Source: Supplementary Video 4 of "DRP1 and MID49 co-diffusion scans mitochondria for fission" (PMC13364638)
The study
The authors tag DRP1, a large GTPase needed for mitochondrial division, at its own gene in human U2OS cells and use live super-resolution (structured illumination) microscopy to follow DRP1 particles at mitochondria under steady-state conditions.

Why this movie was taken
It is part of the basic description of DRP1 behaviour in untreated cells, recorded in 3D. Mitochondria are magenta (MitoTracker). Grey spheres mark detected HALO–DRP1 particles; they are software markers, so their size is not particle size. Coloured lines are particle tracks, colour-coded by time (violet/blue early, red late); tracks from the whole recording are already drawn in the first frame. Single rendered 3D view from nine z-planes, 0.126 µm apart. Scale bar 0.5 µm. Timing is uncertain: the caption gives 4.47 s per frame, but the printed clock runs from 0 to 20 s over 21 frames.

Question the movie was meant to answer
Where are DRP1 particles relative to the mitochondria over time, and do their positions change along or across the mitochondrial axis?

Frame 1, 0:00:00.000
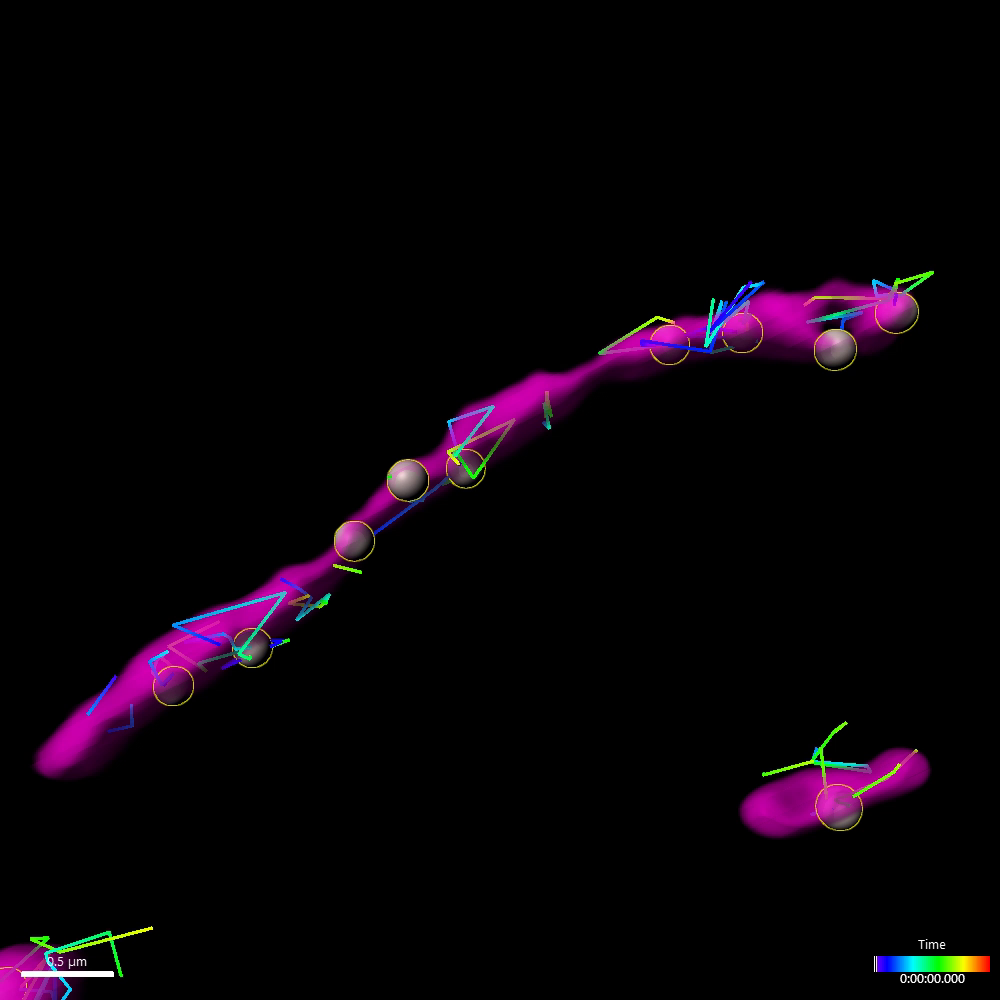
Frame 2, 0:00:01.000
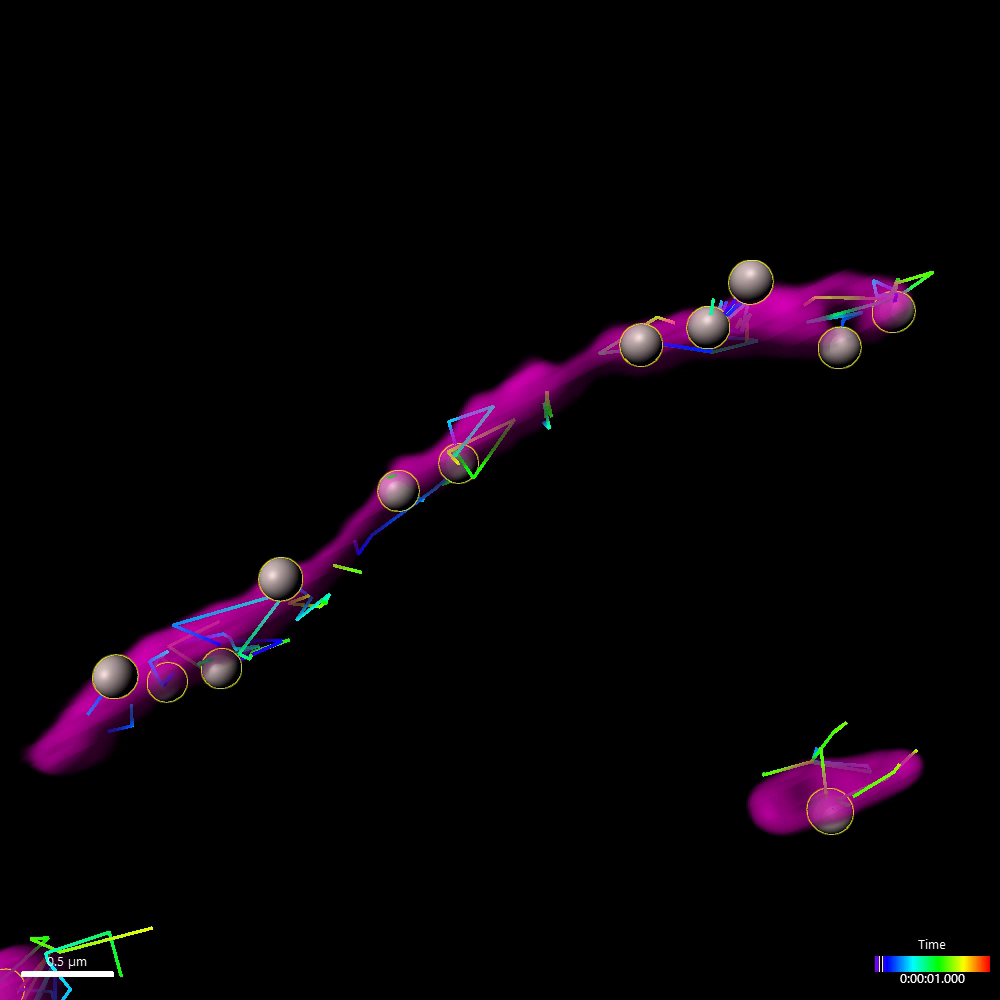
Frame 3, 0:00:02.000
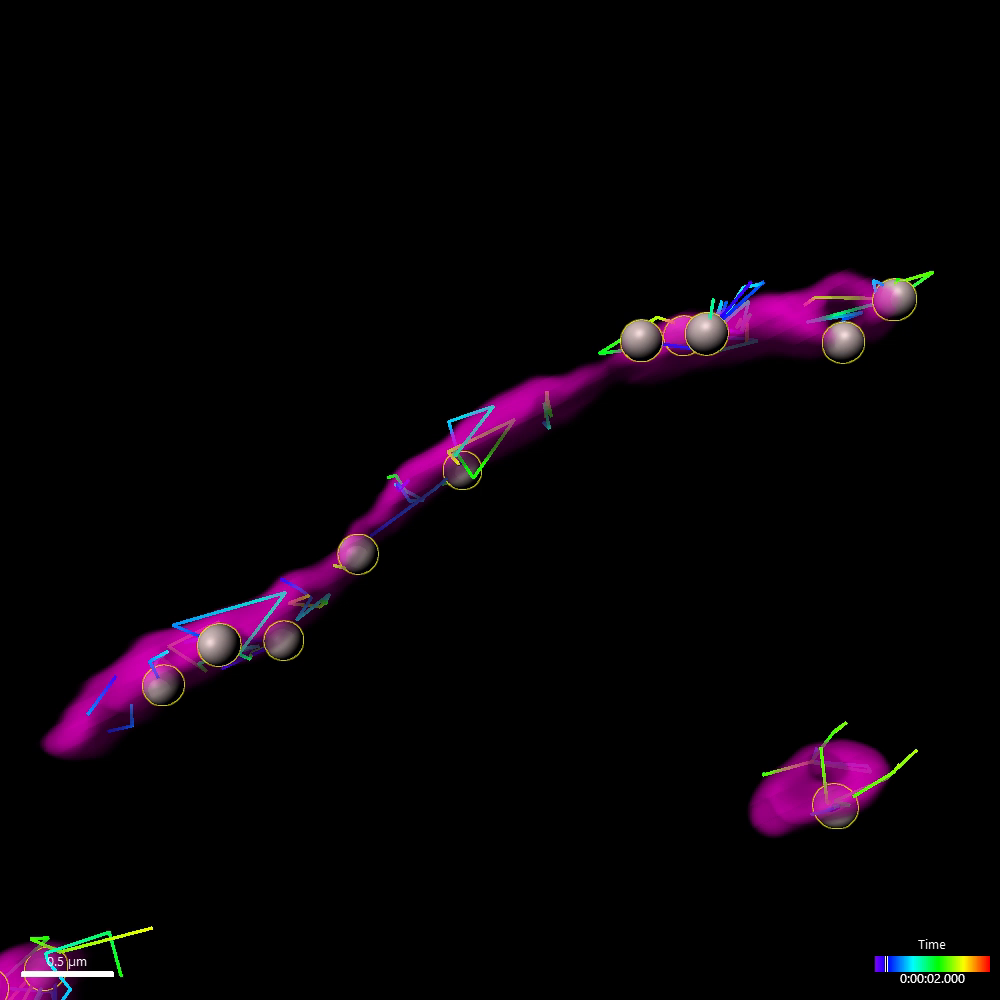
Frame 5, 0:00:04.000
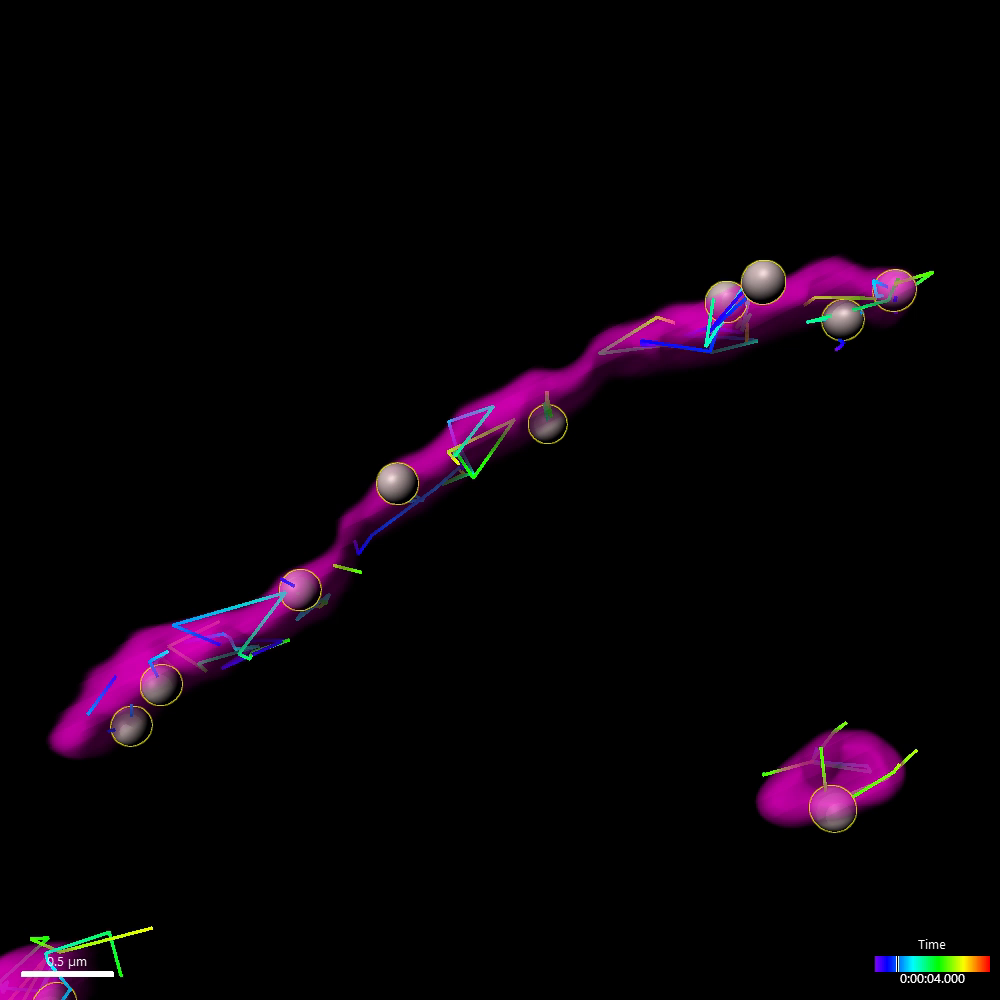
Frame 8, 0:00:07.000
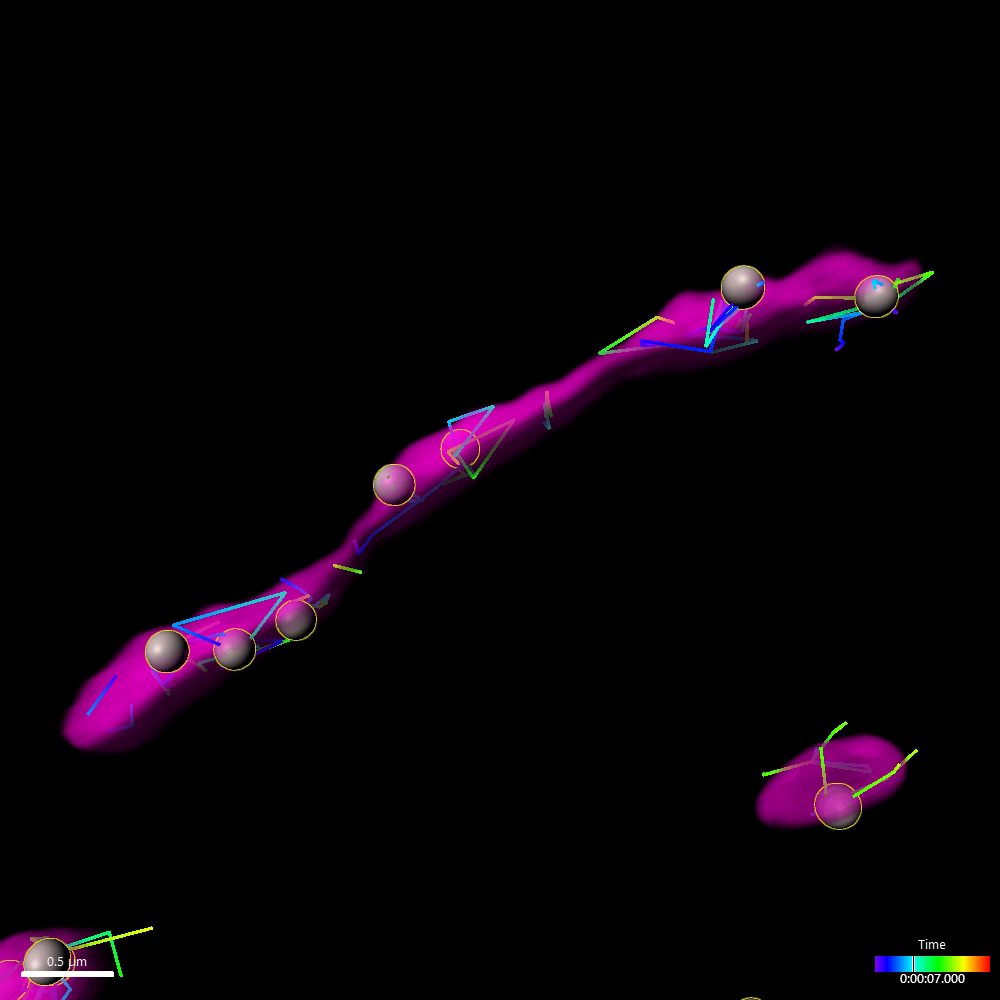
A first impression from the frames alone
DRP1 sites stay fixed in space while the mitochondrial tip withdraws toward them. Seen: the near tip draws in by roughly 0.6-0.8 µm, mostly after frame 10. Markers in the same half keep returning to nearly the same places. One site lies well behind the tip at first (frames 1-5) and is refilled at frames 11, 13, 14 and 16. By frames 15-16 the tip has come to within about 0.25 µm of it. A second site further in is marked at frames 1, 11, 12, 14 and 16 within a few hundredths of a µm. A third, beside the slender stretch, recurs at frames 9, 10 and 12-15. If the outer membrane moved as one body, sites near the tip should have been carried inward. Known: DRP1 can assemble where ER or actin contacts mitochondria. Inference: external contacts may hold these sites while membrane and matrix slip past them, or only the terminal segment shortens and the membrane behind it is stationary. The earlier notes described fixed sites near mid-tubule and at the far end, not in the retracting half. Positions were read by eye, and the markers may be different particles refilling a site.

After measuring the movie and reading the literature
DRP1 spots recur behind a shrinking mitochondrial end
In one mitochondrion whose end pulls in, particles of the division protein DRP1 reappear at a few of the same places, most simply because the part carrying those places moves much less than the end, though this was not tested with a membrane marker.

The deciding tests cannot be run here: the movie shows no raw DRP1 signal, no outer-membrane landmark, and no ER or actin. The test that can be run, lab against organelle coordinates, came out mixed.

The first reader saw DRP1 markers returning to fixed places while one end of a mitochondrion withdrew. The withdrawal is real: about 145 px, nominally 0.8 µm, some 60% of it after frame 10. Video 5 is the same mitochondrion from another angle and shows the tip drawing in too. So the count is one mitochondrion in one recording.

Of three claimed sites, two recur in both views across the withdrawal. Site 1 holds at five frames (1, 2, 11, 13, 14); its claimed returns at 3-5 and 16 are projection overlaps, 0.2-0.35 µm apart in Video 5. Site 2 holds tightly at 1, 12 and 14. Site 3 lies by a waist that hardly moves.

Markers recur more than chance: 42 close pairs against 18±4 in Video 4, 29 against 9 with both views. But comparing early with late frames, Video 4 favours the lab frame (p=0.010), Video 5 alone does not (lab p=0.094, proportional shortening p=0.014), and the combined views do not (lab p=0.14; tip frame p=0.008 at a wider radius).

The simplest reading is that the end does most of the shortening and the shaft beneath the sites moves little. An outline hump beside Site 1 stays at s=175-192 through frame 14, where proportional shortening predicts about 228. Against a wholly still shaft, the hump later reaches about 200, and matrix texture near s=200 shifts inward from about frame 12. The hump is a shape and not tagged membrane, so cause and membrane movement stay untested. A focus change between frames 10 and 11 is possible.

Four independent movies show no repeat. In Video 2 tip DRP1 follows the tip, while inner puncta shift by unequal amounts, so it does not settle whether shaft DRP1 is carried. In Video 3 DRP1 stays on a moving bend and then on the new ends (by eye).

The paper reports mobile particles and immobile puncta; the two figures it cites with this movie were opened and lack this comparison. Ji 2015 already described persistent stationary Drp1 puncta in U2OS cells. What is left is two recurring sites in one mitochondrion, probably ordinary behaviour. External anchoring is possible but unsupported.

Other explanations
1. Chance crowding plus a few stalled or slow particles, about 22%. For: 3-5 markers per frame on a short body; Site 1 'returns' at frames 3-5 and 16 separate in Video 5; early-late tests fail in Video 5 and combined. Against: all-pairs lab clustering p<0.001 in Video 4 and combined.

2. External anchors hold DRP1 while membrane slips beneath, about 10%. For: Sites 1 and 2 hold position in both views through frame 14, while texture near s=200 shows some inward shift at frames 9-14. Against: hump beside Site 1 is nearly still to frame 14; early-late tests mixed; no contact or outer-membrane channel, so untested.

3. Matrix dye withdraws and an empty outer-membrane tail stays, about 3%. Such decoupling is known (PMC10998583). Against: no marker beyond the matrix tip in frames 15-17, but markers appear filtered to the dye.

4. Fixed-pattern signal, detection, or the tip leaving the roughly 1 µm z-slab, about 10%. Near-half projected area falls from 15458 to 11679 px between frames 10 and 11, which a focus or depth change would explain. Markers stop altogether at frame 18 while mitochondria remain. Raw DRP1 is not shown, so this cannot be excluded.

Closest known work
Nearest opened: PMC4755738 (Ji 2015; passages read). In U2OS cells, persistent non-productive Drp1 puncta are seen by confocal and 3D-SIM, stationary or motile, including a 'stationary Drp1 punctum on a motile mitochondrion' (lab or organelle frame unclear from the passage). They warn that mitochondrial motion complicates puncta motility. Same: persistent fixed spots beside motile ones. Left as new: only that 2 sites recur while one end shortens in 1 mitochondrion. 
PMC10998583 (passages read): tubules extend and can retract, outer and inner membranes can decouple, DRP1 at division sites. Differs: no recurring DRP1 sites. 
PMC13364638 (source; passages read). 
PMC11245118, PMC12384166: listings only, not opened.

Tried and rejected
Colour-threshold tip detection (markers split the mask; replaced by axis profiles). Texture matching at s=120 and 380-425 (minimum correlations -0.25, 0.13, 0.02) and at 260-320 (erratic); s=200 is kept as evidence but may be biased by fixed overlays. Outline valley near s=300 (coincides with a drawn track). Single-view clustering as proof (not upheld early-late in Video 5 or combined). Even spacing of sites (s=182, 268, 356) noticed, not tested. Off-mitochondrial fixed pattern: untestable without raw DRP1.

